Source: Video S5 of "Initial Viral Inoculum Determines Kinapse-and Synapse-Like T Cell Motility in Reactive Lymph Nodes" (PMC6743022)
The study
The authors transfer labelled T cells into C57BL/6 mice, infect the mice in the foot hock one day later with a low or high dose of lymphocytic choriomeningitis virus (LCMV clone 13), and follow T cell activation and movement in the draining lymph node over the first 72 h.

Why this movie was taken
It is the 24 h time point after the high dose (7 × 10^5 pfu). The surgically exposed popliteal lymph node was imaged in the living mouse by two-photon microscopy. Green: P14 CD8+ T cells, specific for an LCMV peptide. Blue: SMARTA CD4+ T cells, specific for another LCMV peptide. White: polyclonal control T cells. Orange: high endothelial venules (injected anti-PNAd antibody). Antigen-presenting cells are not labelled. Arrowheads mark example P14 (filled) and SMARTA (empty) cells. Single panel, volume-rendered from z-stacks (11–16 planes, 4 µm apart) taken every 20 s. Clock in min:s, 00:20 to 27:40 in the usable frames. Scale bar 20 µm.

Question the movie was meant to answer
How do virus-specific and control T cells move in the draining lymph node one day after a high virus dose, and do the populations differ?

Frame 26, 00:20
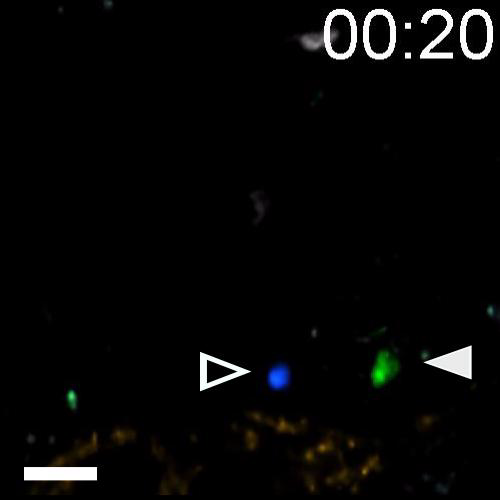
The popliteal lymph node is where T cells search for antigen drained from the infected foot. Naive T cells enter through high endothelial venules, whose PNAd binds L-selectin, and then crawl along the stromal network in the T cell zone. In resting nodes they typically move at about 10 µm/min, guided partly by CCR7 ligands, and briefly scan dendritic cells. When a T cell receptor recognises its peptide–MHC, calcium signalling and integrin adhesion slow or stop the cell, giving it time to integrate activating signals. P14 cells read an LCMV peptide on MHC class I and SMARTA cells read another on class II, while polyclonal cells report how permissive the inflamed node is for movement in general.

One day after the high dose, a P14 and a SMARTA cell lie about 30 µm apart, within roughly 10–15 µm of PNAd-bearing venules. The SMARTA cell is compact and round, about 6–7 µm across, whereas the P14 cell is larger and irregular, about 11 µm long. Two control cells farther from the venules are elongated or curved, as crawling T cells often are. The rounded SMARTA cell could be held by an unlabelled antigen-presenting cell, but one still cannot show arrest; displacement over the next minutes will test it.

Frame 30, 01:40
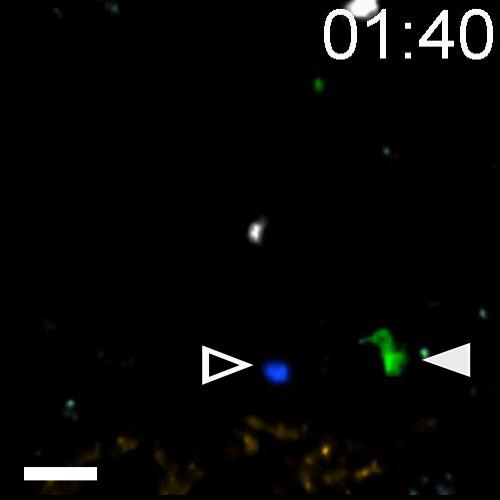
Both virus-specific cells are staying in place while the control cells keep crawling, an early sign of antigen-dependent restraint rather than a node that blocks movement. The SMARTA cell shifts only about 1–2 µm in 80 s and stays compact, which supports the earlier suggestion that it is held. Nearby, the P14 cell's body moves only about 3 µm while an arm joins it within 20 s and then bends. A sliver of P14 signal already lay about 5 µm off the body at 00:20, where the arm's end appears, so the arm was probably there before and its neck filled in or came into depth. Actin polymerisation may still drive it while the bulky body stays anchored, perhaps by LFA-1 adhesion to an unlabelled antigen-presenting cell. The arm could be probing that cell or a neighbour, or it could be a tail or the start of crawling.

One control cell covers about 16 µm, roughly 12 µm/min and close to resting-node speed. The other drifts about 6–7 µm and brightens, probably as it changes depth. With so few cells and so little time, a brief pause remains possible.

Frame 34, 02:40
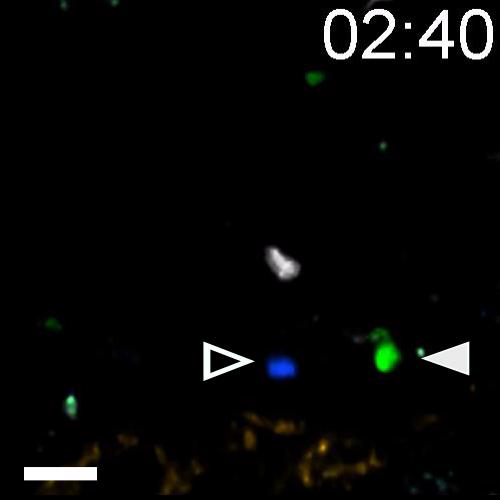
The control cell now goes through one amoeboid crawling cycle, the kind of stepping expected of a T cell that is not held by antigen. It first extends a thin process about 5 µm ahead while its body barely moves, then the body flows into that process within about 20 s, trailing a tail that shortens by 02:40. Actin growth at the front and myosin II contraction at the rear probably drive this. Its net advance is roughly 12 µm in 1 min. The other control cell leaves the view.

The SMARTA cell moves no more than about 2 µm, much of it shared with the venules and so tissue drift. The P14 body also stays within about 2 µm and rounds up as its arm dims without advancing. This argues against the arm starting a crawl; it is probably a retracting process or a tethered tail.

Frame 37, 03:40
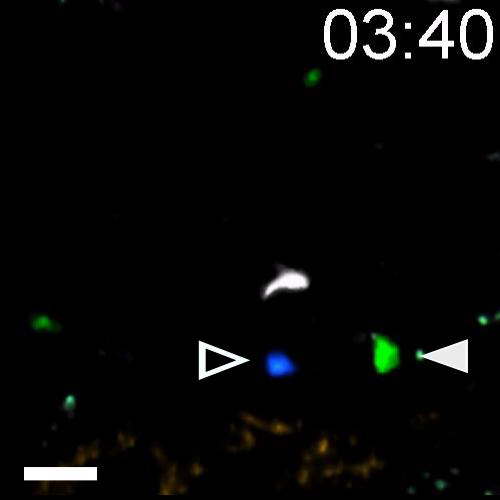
The tracked control cell now pauses to turn, showing that a T cell can slow without evidence of antigen recognition. It pulls in its rear tail by 03:20 as its body shortens, then extends a curved process about 6 µm long toward the SMARTA cell's side within 20 s. Its body advances only about 5–6 µm in the minute, roughly half its earlier pace. The process may be a new actin-driven front after the old polarity collapsed, or a tail left by movement the other way; the next body shift should tell.

The P14 cell draws its dim arm into the body, which fills out to an angular shape about 11 µm long, supporting retraction rather than the start of a crawl. Its body and the SMARTA cell each shift only about 1 µm while their edges reshape. Both probably keep remodelling their cortical actin while adhesion holds them. What separates them from the control cell is therefore sustained confinement, more than speed at any one moment.

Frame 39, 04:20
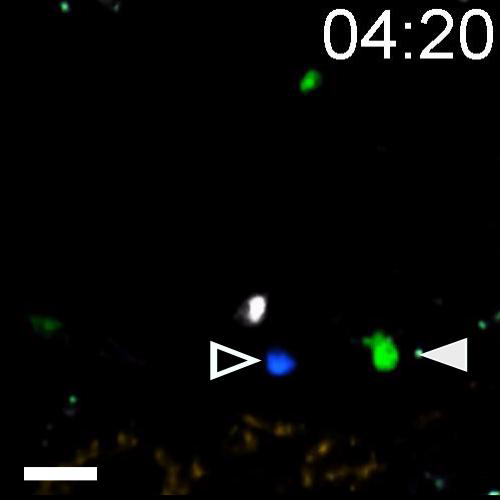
The control cell resolves its turn and speeds off in the new direction, so the curved process was a new leading edge rather than a tail. Its body follows that process within 20 s, drawing out a thin rear, which is then gathered in as the cell rounds up. It covers about 12 µm in 40 s, roughly 17 µm/min, faster than before its pause. Repolarised actin growth in front and myosin-driven rear contraction probably power this, with no sign of antigen restraint. A dim lobe now on its far side from the P14 cell may be the next front or a part at another depth.

The SMARTA cell, now only about 7 µm away, shifts its centre by about 1 µm. The P14 body also holds while pushing short lobes, about 3 µm long, from its end nearer the control cell, so protrusion has resumed without travel. Two dimmer P14 cells elsewhere barely move either, suggesting that confinement extends beyond the marked cell.

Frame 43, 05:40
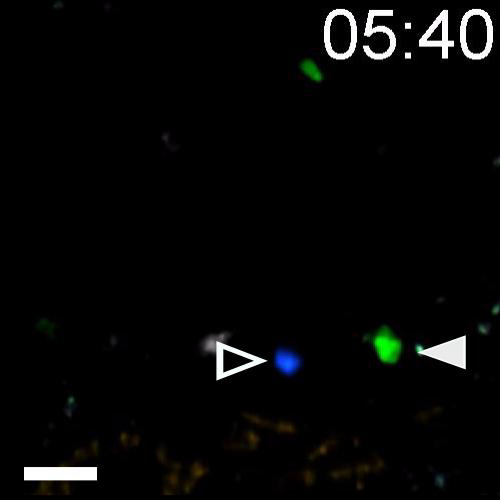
The control cell crawls past the SMARTA cell without stopping, so sharing the same neighbourhood does not arrest a T cell that lacks a known LCMV specificity. The dim lobe noted at 04:20 proves to be its next front: by 04:40 the body has shifted into that side, with a thin tail behind. It travels about 14 µm in 80 s, near 11 µm/min, slowing to about 2 µm between 05:00 and 05:20 before stepping about 5 µm. Uneven actin protrusion and rear contraction probably produce this rhythm. The cell dims at the end, probably as it leaves the imaged depth.

The SMARTA and marked P14 cells shift only about 2 µm, part of it tissue drift. The P14 cell withdraws its short lobes within 20 s, stays smooth and oval, then turns angular with a small new lobe. The SMARTA cell narrows and rounds out again. Both thus remain mechanically active while confined, consistent with anchoring to antigen-presenting cells. The distant P14 cell elongates and shifts about 3 µm, so it is less clearly held.

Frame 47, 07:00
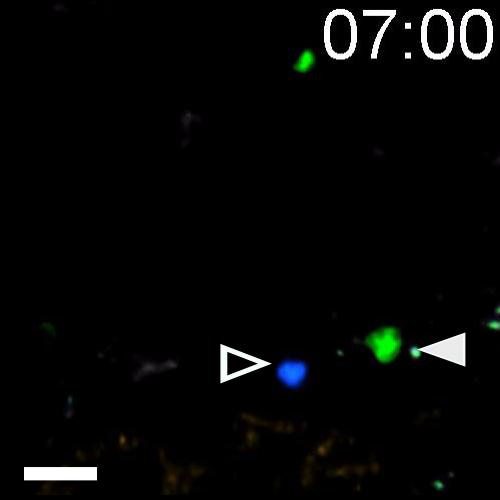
The SMARTA cell makes one short step and a smaller sideways one, so its confinement is local anchoring with some slack rather than complete immobility. It shifts about 3 µm toward the venules between 05:40 and 06:20, while the venules and marked P14 cell barely move, which rules out tissue drift; the virus-specific cells' image at 06:00 repeats the previous one, so the moment of the step is uncertain. It flattens, becomes wedge-shaped, then rounds up, shifting about 2 µm toward the P14 cell by 07:00. It may be sliding over the surface of an unlabelled antigen-presenting cell, or being carried by one; a brief failed attempt to crawl away is also possible.

The P14 cell stays within about 1 µm while it broadens and regrows a lobe on its SMARTA-facing side. The distant P14 cell takes a similar 3 µm step and then stays, so it looks more restrained than I suggested.

The passing control cell, dim but probably the same one, covers about 18 µm and stretches out, slowing only in the last 20 s. A second control cell brightens and fades within about a minute, probably crossing the imaged depth. Crawling therefore remains possible here.

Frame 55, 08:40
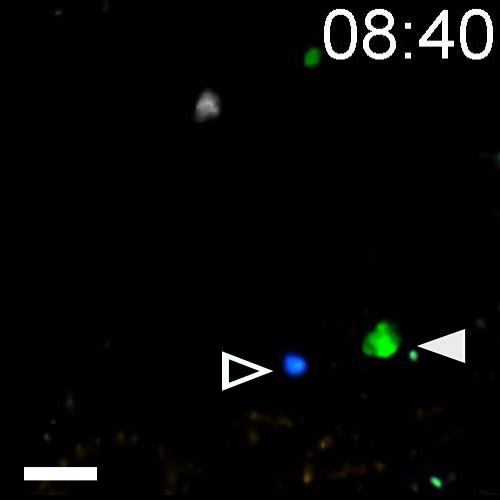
The SMARTA cell stays confined while wandering in a small loop. It slides about 2 µm farther toward the P14 cell by 07:40, then returns about the same distance by 08:40 and drifts about 2 µm away from the venules, up to 1 µm of that shared with the tissue. This undoes roughly half of its earlier step, and its outline becomes smaller and rounder. Such reversals fit a cell tethered to one site or sliding over one antigen-presenting cell, and weaken the idea that it was starting to crawl away.

The marked P14 body shifts only about 1 µm but changes where it protrudes. It pulls in the SMARTA-facing lobe while extending a broad one on the side away from the venules, which shortens by 08:40 to a small knob. Actin probably still drives protrusion without releasing the anchor. The distant P14 cell moves about 2 µm and then dims, and another dim P14 cell vanishes, probably through changes in depth.

The passing control cell moves about 6 µm, rounds up and is lost. Another control cell appears by 08:00 and shifts only 1–2 µm in 40 s while brightening; it may be pausing or crawling through depth, so a still position alone does not prove antigen arrest.

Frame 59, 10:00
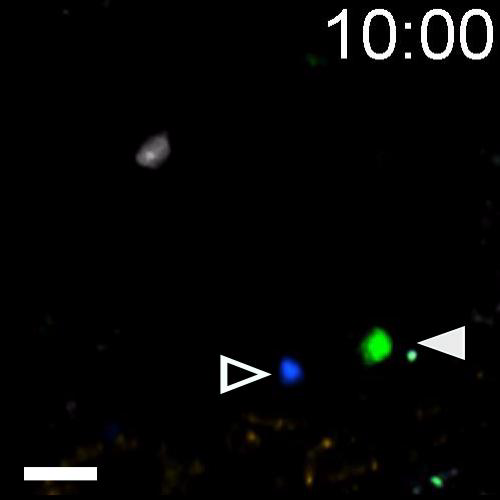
The control cell that seemed paused at 08:40 now crawls about 20 µm in 80 s, near 15 µm/min, so its brief stillness was not lasting arrest. It stretches into a narrow-waisted form about 11 µm long by 09:00, shortens, stretches again by 09:40, then gathers into a pear shape with a short tail. Its steps vary from about 3 to 6 µm per 20 s, as expected when front protrusion and rear contraction alternate; the waist may mark squeezing between neighbours.

The SMARTA cell holds until 09:40, then shifts about 1.5 µm toward the venules and becomes wedge-shaped. The venules move about 0.5 µm the same way, so this is at most a 1 µm step of its own and does not yet show renewed travel. The marked P14 cell withdraws its knob by 09:00, notches its SMARTA-facing side at 09:40 and ends as a smaller oval. Its centre shifts about 2 µm, partly through this reshaping. The distant P14 cell fades almost in place, probably by changing depth.

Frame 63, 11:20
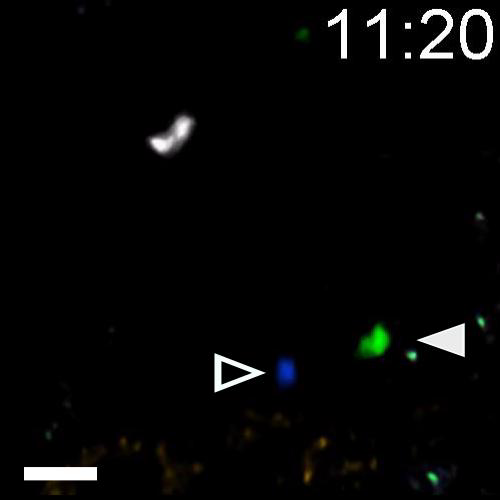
The control T cell pauses, repolarises and starts crawling again. It hardly moves until 10:20, rounds up by 10:40, then extends a front about 14 µm from its nearly stationary rear by 11:20. Cell contents now fill two lobes joined by a thinner waist, so the body is probably being squeezed forward between neighbours before myosin II retracts the rear. Its centre advances only about 7 µm, half its earlier pace or less. The front grows from the side where I saw a short tail at 10:00, so it either reversed or that tail was already a front.

The SMARTA cell moves about 2–3 µm toward the venules by 10:20, while they hold or shift slightly the other way, and returns more than half way by 11:20 while narrowing, again fitting a slack tether. The marked P14 cell extends a thin process toward the venules, withdraws it, then forms a broader SMARTA-facing lobe without leaving. The distant P14 cell, if the same one, moves about 7–8 µm, so my view that it was restrained weakens; P14 cells may not all be held.

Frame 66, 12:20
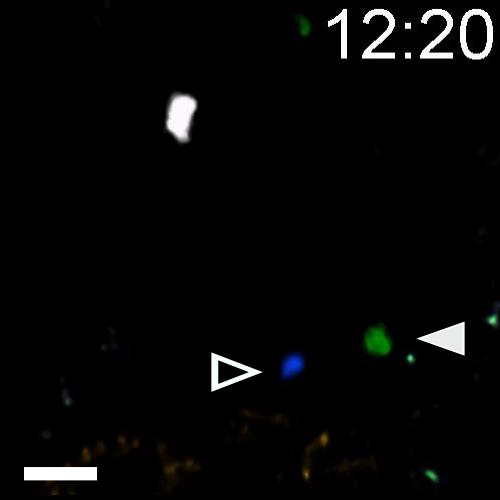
The control T cell completes the crawling cycle it began at 11:20, confirming that the smaller lobe was its rear. By 11:40 most of the cell has passed through the waist into the front lobe. By 12:00 the old rear is gathered in, leaving short rear projections, while a pointed front forms away from the venules. The cell then elongates along this new axis to about 13 µm. Myosin II contraction probably empties the rear while new actin growth redirects the front. Its centre advances only about 5–6 µm, so a reorienting control cell can briefly be slow without antigen arrest.

The SMARTA cell broadens from its narrow form by 11:40, then by 12:20 has shifted about 2 µm away from the venules, up to half of it shared tissue drift. This again fits a slack tether. The virus-specific cells' image at 12:00 repeats the 11:40 one, so it says nothing about whether they paused. The marked P14 cell stretches its SMARTA-facing lobe into a taper, then withdraws it and rounds to about 8 µm, its body still in place. The distant P14 cell elongates but shifts only about 2–3 µm, partly drift, so its earlier movement was not sustained.

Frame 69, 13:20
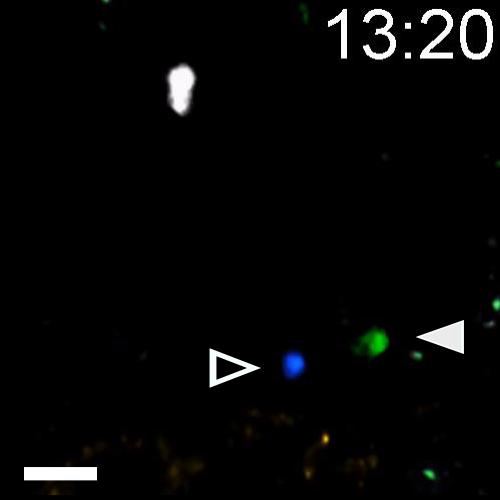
The control T cell now follows the front it set up at 12:20 and travels steadily away from the venules, so its earlier slowness was a turn rather than antigen arrest. Front and rear both advance, moving its centre about 8 µm in the minute, fastest in the first 20 s. The front is pointed at 12:40, hooks sideways at 13:00, then becomes a broad leading lobe with a tapered rear by 13:20. Actin protrusion is probably testing a side path before the body fills the forward one, though crowding by unlabelled neighbours could also bend it.

The SMARTA cell stays within about 1 µm, narrowing by 13:00 and rounding out again. The marked P14 cell changes from round to three-cornered to arched, then holds a dim, roughly 5 µm lobe toward the SMARTA cell while its main body stays put. Repeated protrusion without travel continues to favour local anchoring. The distant P14 cell shifts about 3–4 µm and fades, probably partly through depth, so its restraint remains uncertain.

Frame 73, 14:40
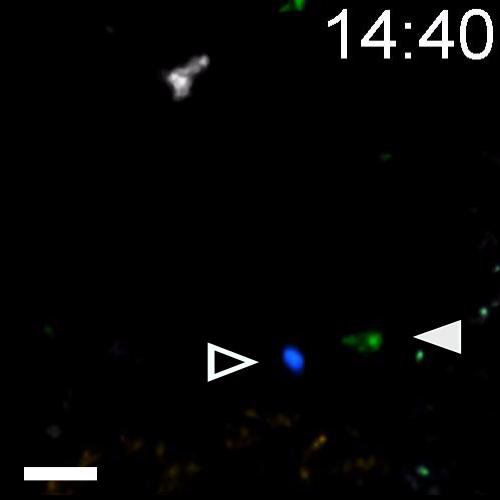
The control T cell stops to choose a new direction, so its steady run noted at 13:20 did not last. It gathers into a rounded body with a short rear tail by 13:40, then its centre wanders only about 1-2 µm. By 14:20 a fine process pokes out on the side away from the marked P14 cell. By 14:40 that process has shrunk to a nub, and an arm about 7 µm long extends on the opposite side, away from the venules. Competing actin protrusions are probably deciding its next front. The body dims as it does so, perhaps because it shifts in depth.

The marked P14 cell keeps its dim SMARTA-facing lobe and remodels it: the lobe narrows, forks by 14:20, then tapers, with its tip gaining about 3 µm. The bright body follows by only 1-2 µm, so it stays anchored, though a slow slide toward that side is possible. Its tip ends about 10 µm short of the SMARTA cell, so the two are not visibly touching. The SMARTA cell slides about 2 µm away from the P14 cell by 14:00, then steps about 3 µm back toward it and away from the venules within 20 s, up to half of it shared with the tissue, while alternating between round and oval. Its net shift is only about 1-2 µm, another reversal within a small area. The distant P14 cell moves 2-3 µm at the edge of view.

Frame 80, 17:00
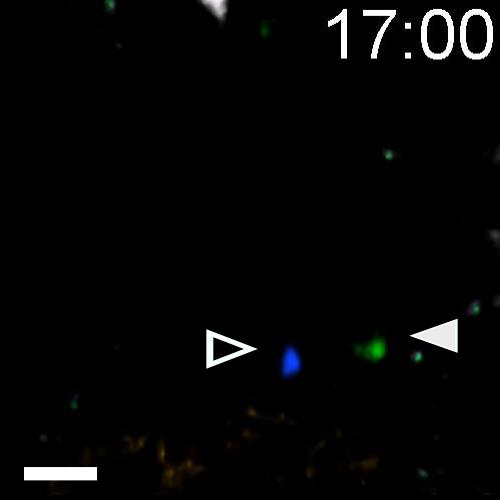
The control T cell commits to the arm it put out at 14:40 and resumes crawling, so that halt was a choice of direction rather than arrest. By 15:00 most of the cell has moved into the arm with a dim rear trailing. It then becomes a compact oval and turns away from the venules by 16:00, covering about 16 µm in 80 s, near 12 µm/min. Its front leaves the view by 16:20, but its tapered rear keeps following at about 3-4 µm per 20 s. Myosin II contraction probably drives this follow-through.

The marked P14 cell withdraws its SMARTA-facing lobe, whose tip pulls back about 3 µm, while its body settles about 2-3 µm toward the venules. This argues against the slide I suggested at 14:40 and fits a slack tether. The SMARTA cell's centre shifts by no more than about 1 µm as the cell becomes wedge-shaped. The distant P14 signal thins, dims and shifts roughly 10 µm; if one cell, it is crawling, so not all P14 cells are held.

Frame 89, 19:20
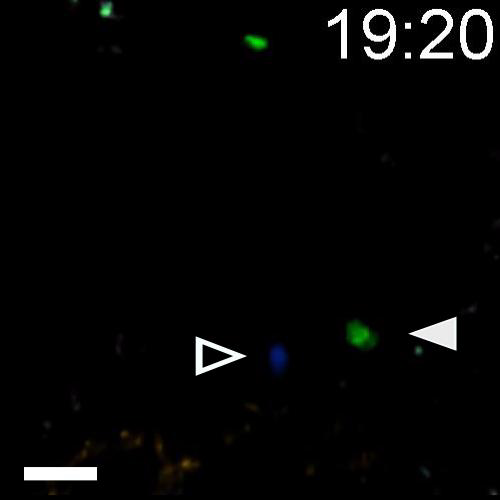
Both marked virus-specific T cells take short steps and then stay local, so their confinement has slack without becoming sustained travel. The P14 cell broadens by 17:40 and moves about 4 µm away from the venules by 18:20, up to 1 µm of it tissue drift. This more than reverses its settling toward them at 17:00. It then stretches to about 10 µm, hardly advances and gathers into a compact body by 19:20. It may be sliding across one unlabelled antigen-presenting cell, or being carried by one; a brief release and re-anchoring is also possible.

The SMARTA cell holds until 17:40, then steps about 2–3 µm away from the venules, narrows and lengthens. By 19:20 it shortens and moves partly back, ending about 3 µm sideways. It dims, probably by changing depth, so some movement may be hidden.

The distant P14 cell brightens in place of the faint signal, then shifts only about 2 µm after 17:40, so the crawling I suggested was not sustained. The control cell leaves and another faint one appears only briefly, so the moving comparison is lost for now.

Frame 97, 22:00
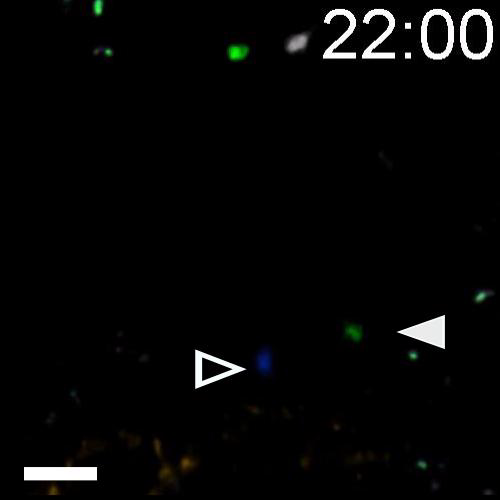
A control T cell crawls in from below the distant P14 cell's neighbourhood at about 15 µm/min, so the node still supports crawling while both marked virus-specific cells stay local. It appears faintly at 20:40, covers about 15 µm by 21:40, and ends bright about 15 µm from the distant P14 cell, slowing to 2–3 µm per 20 s as it reorients.

Both marked cells keep reshaping within a few micrometres. Up to 20:20 they shift about 2 µm (SMARTA) and 3–4 µm (P14) toward the venules, but the venules shift about 2 µm with them and then return, so much of this is tissue drift. The P14 cell puts a small knob on the side away from the SMARTA cell at 19:40, then spreads to about 10 µm long by 20:40. By 21:20 only a shrinking dim patch remains, centred about 3–4 µm nearer the SMARTA cell. The cell may have stepped that way, or part of it may have left the imaged depth, so release is not shown. The SMARTA cell becomes wedge-shaped by 21:20 and shifts about 2 µm farther from the P14 cell, a slow slide that may stretch its tether. The virus-specific cells' image at 21:00 repeats the previous one, so no pause can be read there.

The distant P14 cell stays within about 2 µm to 20:40, allowing for drift, then moves about 4 µm by 22:00, again a short step.

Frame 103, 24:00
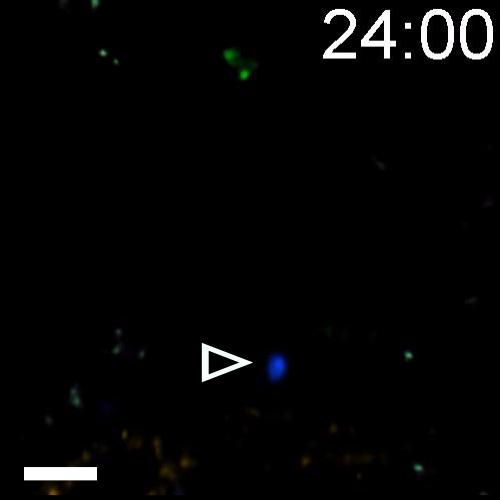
The SMARTA cell makes its largest excursion in a while and then turns back, so its confinement still looks like a slack tether rather than release. It moves almost 4 µm toward the venules in the first 20 s and about 6 µm by 23:00, then returns roughly 4 µm by 24:00, ending about 4 µm from its start. The venules shift only about 1 µm, so drift does not explain this, and the slide away from the P14 cell noted at 22:00 did not continue. It broadens, turns angular and ends oval and brighter, probably nearer the imaged depth; it could be crossing one antigen-presenting cell or riding on it.

The marked P14 cell fades to a faint arc, probably leaving the imaged depth, so its anchoring can no longer be judged. The distant P14 cell shifts about 4 µm, holds, then spreads into two lobes about 6 µm apart joined by dim signal by 24:00. It is probably pushing cell contents into a new front; division is less likely this early. The control cell stretches, moves about 5 µm in a minute and is lost.

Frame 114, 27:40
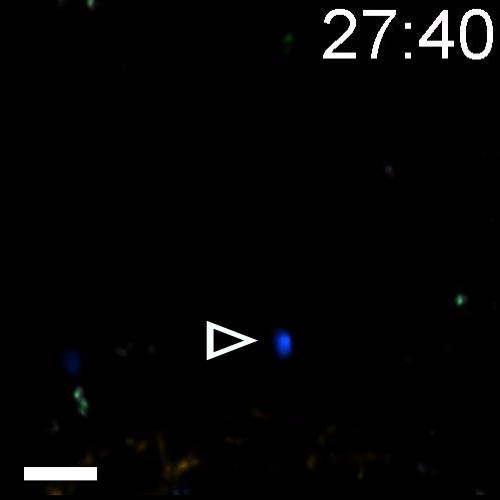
A second, dimmer SMARTA cell near the venules starts to crawl, so not every virus-specific CD4 T cell is held. It creeps about 2 µm by 25:20, then covers about 11 µm away from the venules by 27:00, near 7 µm/min, before slowing. It could be between antigen contacts or not yet engaged; fading leaves its shape unclear.

The marked SMARTA cell steps about 3 µm away from the venules by 24:40, rounds up and wanders back about 1–2 µm, then moves about 4 µm farther and narrows by 27:00 before stopping again. This reverses its earlier excursion, consistent with a slack tether, though slow release remains possible.

The distant P14 lobes merge into one compact body by 24:40 as its centre advances about 5–6 µm in 40 s, supporting crawling over division; it then fades within about 2–3 µm of that place. Faint P14 signal 13 µm away at the end may be another cell. Only a flickering trace of P14 signal remains near the marked P14 cell's last site, as late as 26:40 and about 7 µm nearer the SMARTA cell; it may be an edge of that cell, so its hold cannot be judged. With no clearly trackable control cell, the contrast with controls rests on earlier minutes: they crawled between pauses, while the marked cells stayed local.

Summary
T cells crawl through the lymph node by actin-driven protrusion and rear contraction (PMC4865483). In other studies, recognition of peptide–MHC slows or anchors them on antigen-presenting cells. Here, 24 h after high-dose LCMV, control T cells crawled in bursts. One passed about 7 µm from the marked SMARTA cell at 04:20 without stopping. A control cell followed from 08:00 alternated pauses, turns and runs up to about 15 µm/min, and moved nearly 40 µm between 11:20 and 17:00 as it left view. Another crawled about 15 µm between 20:40 and 21:40.

The marked P14 cell stayed near the venules, repeatedly extending and withdrawing lobes, until it faded from about 21:20, leaving only traces to 26:40. The marked SMARTA cell stayed compact and made short, often reversed steps, ending about 9 µm from its start after 27 min, about 2 µm of that tissue drift. Both were probably held by unlabelled antigen-presenting cells. Restraint was not universal: a distant P14 cell moved intermittently, and a second SMARTA cell crawled about 11 µm between 25:20 and 27:00.

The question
The movie answers partly. The marked P14 and SMARTA cells remained local while control cells travelled, best seen from 00:20 to 05:40, when a control cell crossed the same neighbourhood, and from 08:40 to 17:00. Over 3 min the marked cells typically shifted about 2–4 µm and the two longest-tracked controls about 17–21 µm. In the study's uninfected-node movie, P14 and SMARTA cells typically moved 10–20 µm in 3 min, so confinement is not their default. The node therefore permitted crawling, and the difference fits antigen-dependent restraint. P14 and SMARTA cells were similarly confined, but the P14 cell was larger and more protrusive. Controls also paused, so sustained displacement separates them better than momentary speed. With few cells, depth losses, some repeated images of the virus-specific cells and no trackable control cell after about 23:00, population differences cannot be established. Unlabelled antigen-presenting cells leave the cause of confinement inferred.

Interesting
First, the marked P14 cell kept protruding while its body stayed local, often toward the SMARTA cell (07:00, 11:20, 13:20–14:40). It may scan neighbours while anchored, or respond to a local cue; directional bias is uncertain. Labelling dendritic cells and F-actin, and comparing lobe angles with chance, would test this.

Second, the SMARTA cell moved out and back, notably by about 6 µm and then 4 µm between 22:00 and 24:00, more than the venules drifted. It could slide over one antigen-presenting cell, ride on it, or alternate contacts. I am fairly confident of the movement, not its cause. Labelled dendritic cells, a calcium reporter and MHC-II blockade would distinguish these.

Third, the second SMARTA cell crawled about 11 µm while the marked one moved only about 4 µm (25:20–27:00). Antigen access may be patchy, or activation asynchronous; one dim cell makes this tentative. Nur77 or calcium reporters, longer tracking and mapped viral antigen could test it.

